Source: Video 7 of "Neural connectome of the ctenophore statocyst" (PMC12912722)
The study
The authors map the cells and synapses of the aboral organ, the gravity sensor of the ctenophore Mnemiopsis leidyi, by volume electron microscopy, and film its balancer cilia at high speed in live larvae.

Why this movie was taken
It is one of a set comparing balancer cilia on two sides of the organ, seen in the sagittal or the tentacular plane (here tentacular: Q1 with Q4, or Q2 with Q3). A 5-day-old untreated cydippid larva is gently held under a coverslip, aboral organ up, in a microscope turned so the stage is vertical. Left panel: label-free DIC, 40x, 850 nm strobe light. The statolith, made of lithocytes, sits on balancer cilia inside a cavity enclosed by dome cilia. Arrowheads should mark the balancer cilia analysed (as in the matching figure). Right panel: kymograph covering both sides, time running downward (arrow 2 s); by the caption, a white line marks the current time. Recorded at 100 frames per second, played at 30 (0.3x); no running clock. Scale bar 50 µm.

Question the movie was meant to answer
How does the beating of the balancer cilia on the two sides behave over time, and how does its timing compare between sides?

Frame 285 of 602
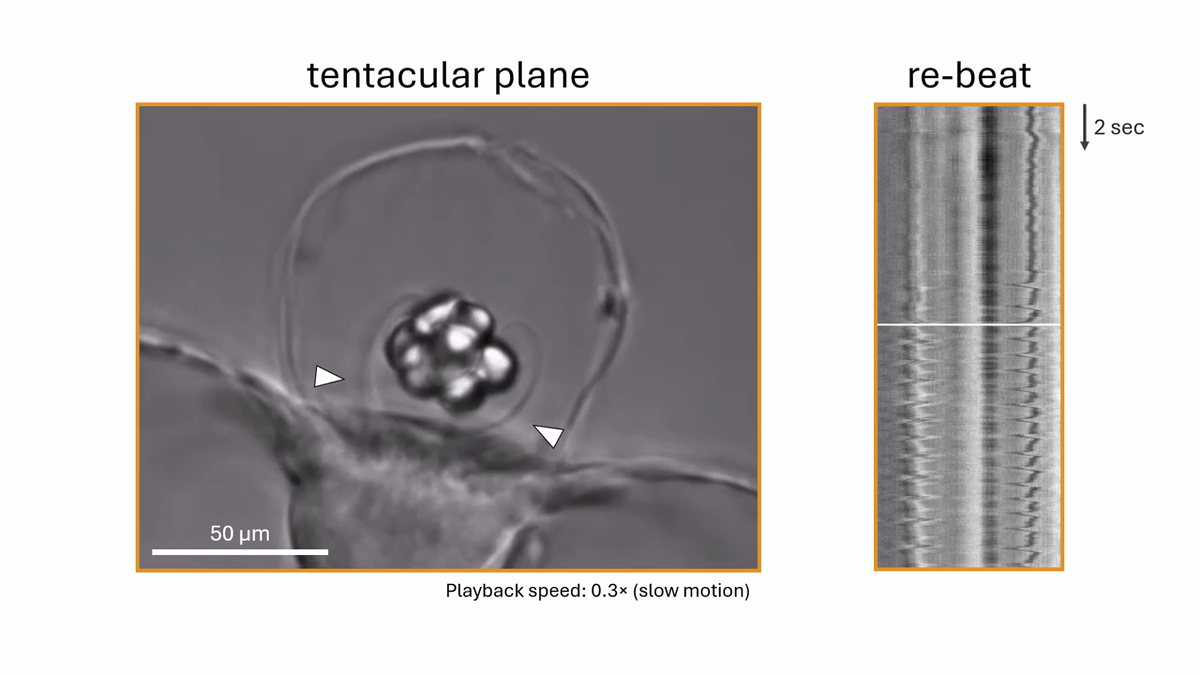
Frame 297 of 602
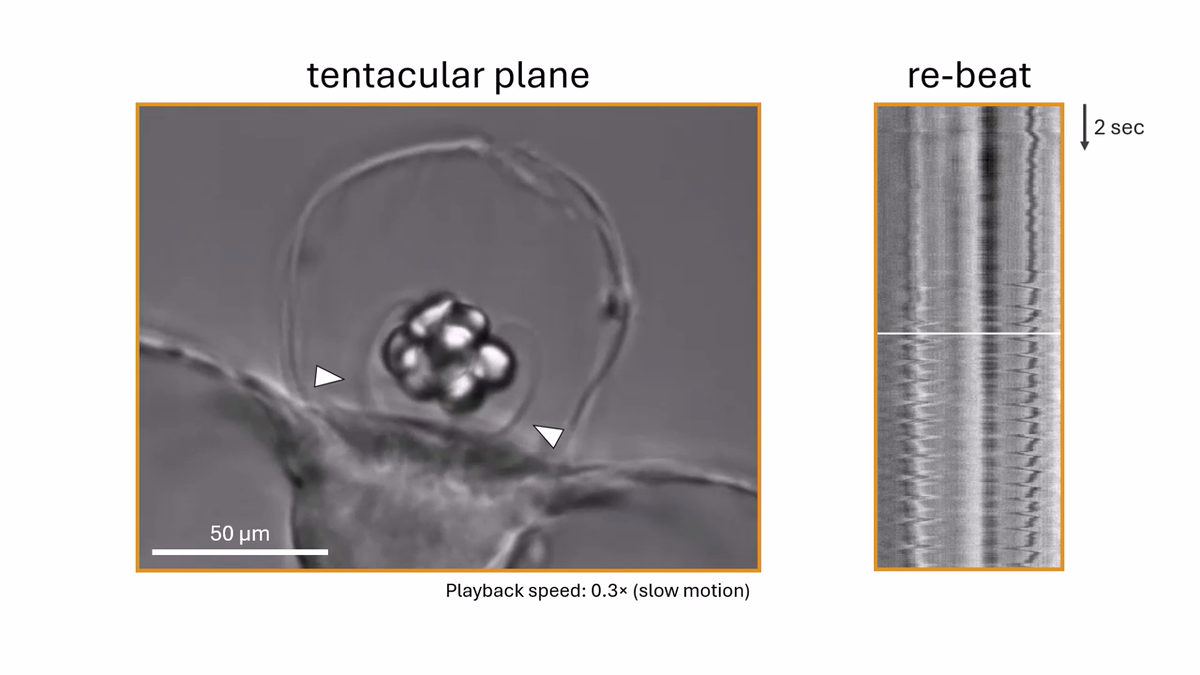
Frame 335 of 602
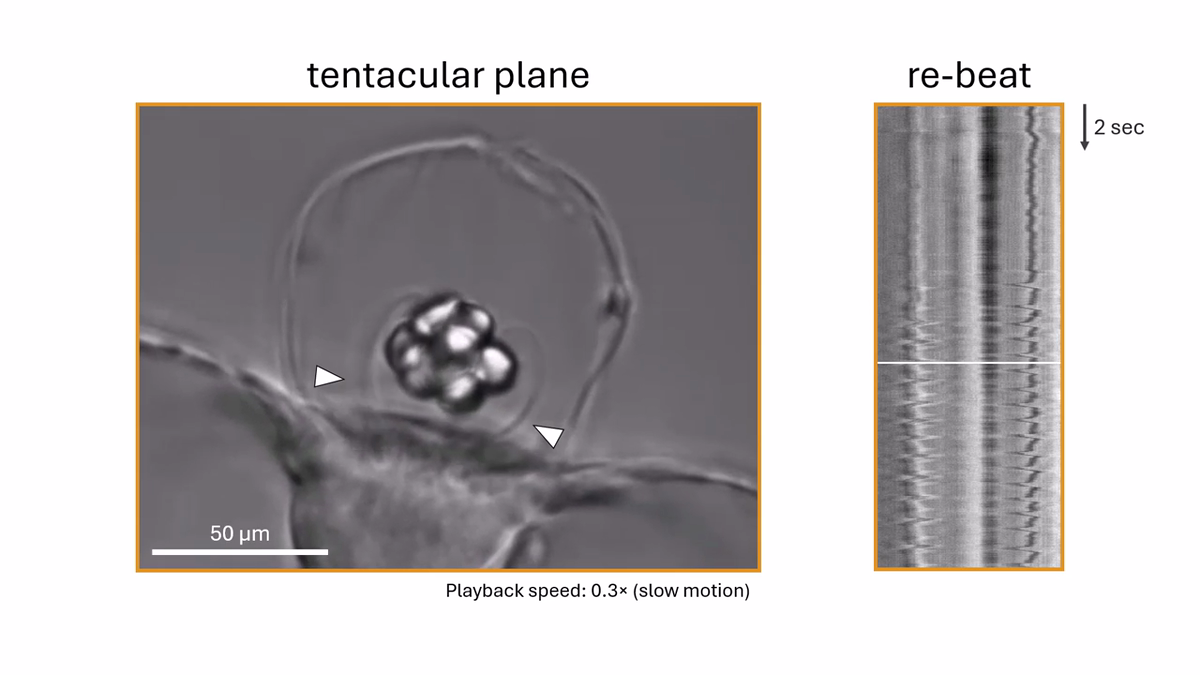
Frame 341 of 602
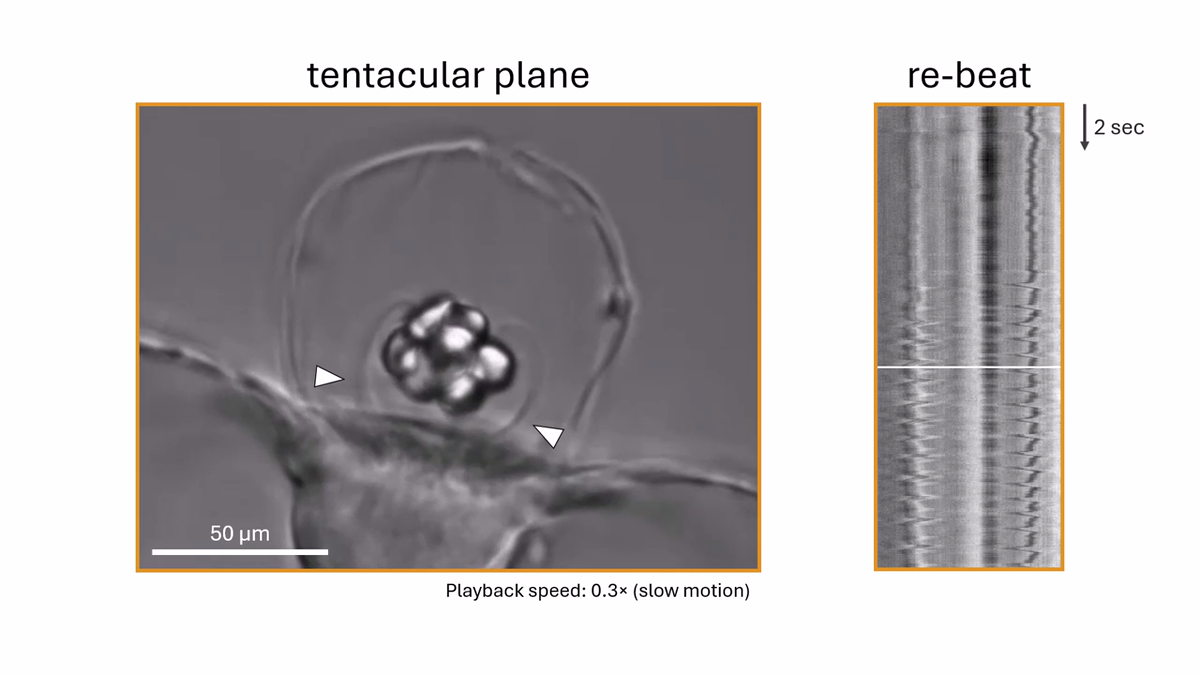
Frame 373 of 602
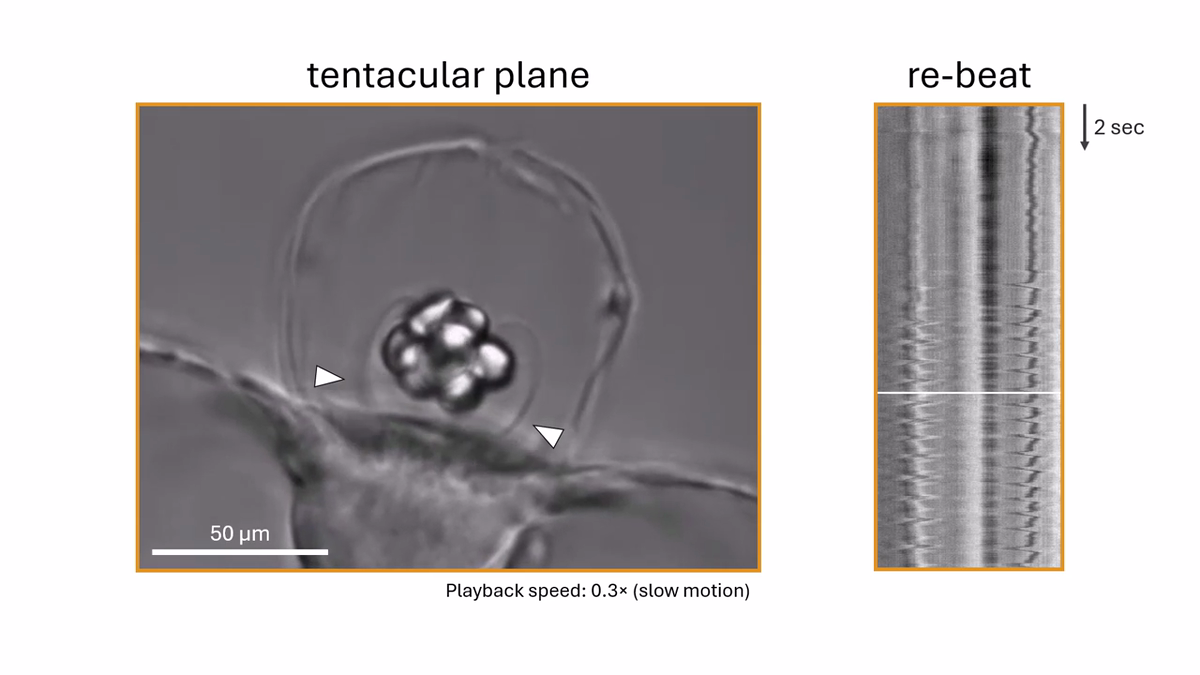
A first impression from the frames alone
The two balancer groups run at different rates and slip through each other's phase. Seen in the kymograph and frames: between about frames 283 and 574 the lower-arrowhead group completes about 14 intervals of roughly 21 frames, and the opposite group about 11 of roughly 26. Strokes nearly coincide around frames 283, 386, 409 and 507, and fall near mid-cycle around frames 357 and 481. Inference: a shared gate may arrest and release both groups, but stroke timing appears to be set within each quadrant. A lasting rate difference between quadrants would drive their comb rows differently, although the statolith load shows no visible tilt.

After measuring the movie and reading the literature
Two balancer groups beat at different rates
In this one comb-jelly larva, the cilia on two sides of the gravity organ beat at different rates for about three seconds after restarting (about 4.8 versus 3.8 times per second), so their strokes drift in and out of step.

What could not be tested comes first: with one re-beat event, no raw data and no rotation of the larva, the cause of the rate difference is open. The rate difference itself is real.

The balancers hold up one statolith and, in the source paper, stop and restart under presumed nerve-net control. I calibrated the kymograph against its moving line and extracted strokes. From frame 282 to 574 the lower-right group makes 14 intervals of 20.7 frames (4.84 Hz), the left group 11 of 26.2 (3.81 Hz). The live panel reproduces all 12 left strokes, and each period dominates on its own side. The left group loses about three cycles with no fixed lag. Weaker left flickers are not full strokes and would not equalise the rates. The '2 sec' arrow is playback time, about 0.6 s real.

The interpretation is only partly supported. Among upright movies, video 6 slips clearly (1 of 3), video 5 probably does, but its detection is incomplete, and video 4 stays near 1:1 for about 12 beats. Videos 4 and 5 look like one larva. Other results also count against fully separate timing: here 7 of 12 left strokes fall within three frames of a right stroke against 3.5 expected, a test chosen after seeing the data, although circular clustering is not significant (p = 0.42). Release is not cleanly shared: the right group makes full strokes at 234 and 262 while the left only flickers before 282. Two rates on one side of video 6 hint that the unit may be smaller than a quadrant, but live maps do not separate them. The first reader's 'no visible tilt' is doubtful: the floor slopes roughly 5-14 degrees by hand reading, and tilt strongly unbalances rates in video 8. Effects on comb rows are not filmed.

The source paper already plots much of this. Tentacular bar plots in Fig. 4E and supplement 1D-F (4 of 4) show one side near 17-20 Hz and the other near 10-12, and the Fig. 4C re-beat kymograph has more strokes in one trace. The text stresses correlated, mirror-symmetric beating; correlation does not see a rate ratio or phase. Each cluster as a pacemaker is in its introduction, and slipping of unequal ciliary oscillators is known in Chlamydomonas. What remains is a phase measurement in one larva plus one clear repeat: a modest, expected result, and a caution that shared gating need not mean shared stroke timing.

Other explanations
1. Unequal gravity load from slight tilt. For: the organ floor slopes down to the right by roughly 5-14 degrees (hand reading of; automatic fit failed); tilt drives rates apart in video 8. Against: within the authors' 20-degree limit; in video 5 the faster side seems to change within seconds, but that rests on incomplete detection and reading by eye. Untested without rotating the larva. Probability it contributes: 0.45. Compatible with local oscillators.

2. Weak or intermittent locking through statolith, fluid or nerves. For: 7 of 12 near-coincidences (post hoc p = 0.013) and video 4 near-lock (p = 0.02-0.04). The mean statolith trace changes by about 2 px (~0.5 um) around left strokes but only about 1 px around right ones, with no significance test. Against: no circular clustering here (p = 0.42), free slip in video 6. Probability 0.2.

3. Missed left strokes equalising the rates. Against: two readouts give the same 12 strokes; flickers are not stroke-shaped. Probability 0.05.

4. Compression, frame repetition or scaling artefact. Against: live pixels and kymograph agree. Probability 0.02.

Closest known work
Nearest, opened: PMC12912722 (source). Same: unequal left-right rates under common rises, falls and re-beats. Left as new: only the explicit stroke-time phase measurement. Its introduction cites Horridge 1965 and Tamm 1980 for balancer clusters as pacemakers with load-dependent frequency; I did not read those, and they may already cover independent timing.

PMC3973360 (opened, passages): phase slips between weakly coupled Chlamydomonas flagella of different intrinsic frequency. Same: unequal ciliary oscillators slip. Differs: those are normally locked with rare slips.

PMC10272528 (opened, passages): transmitters and cilia beating in other ctenophores; no balancer pair timing in those passages.

PMC4113993 and PMC5531833 (not opened; abstract openings only): hydrodynamic coupling of Volvox cells with distinct frequencies; neural coordination of ciliary arrests in Platynereis.

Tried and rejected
Constant lag or 1:1 locking here (rejected). Stable 5:4 ratio: 5 against 4 strokes per second, no repeating phase sequence seen, but 3 s is too short to exclude it. Missed left strokes (rejected). Phase clustering at 0 and 0.5 (p = 0.20, not supported). Floor-tilt fit failed. Two different rates on the right side in video 6 (8.1 and 5.4 Hz in the kymograph): live-pixel maps overlap and do not separate them cleanly, so suggestive only. Automatic detection in videos 5 and 6 missed strokes; video 6 re-read by hand, video 5 not redone. First kymograph crop of the other movies used wrong columns, redone in a check.

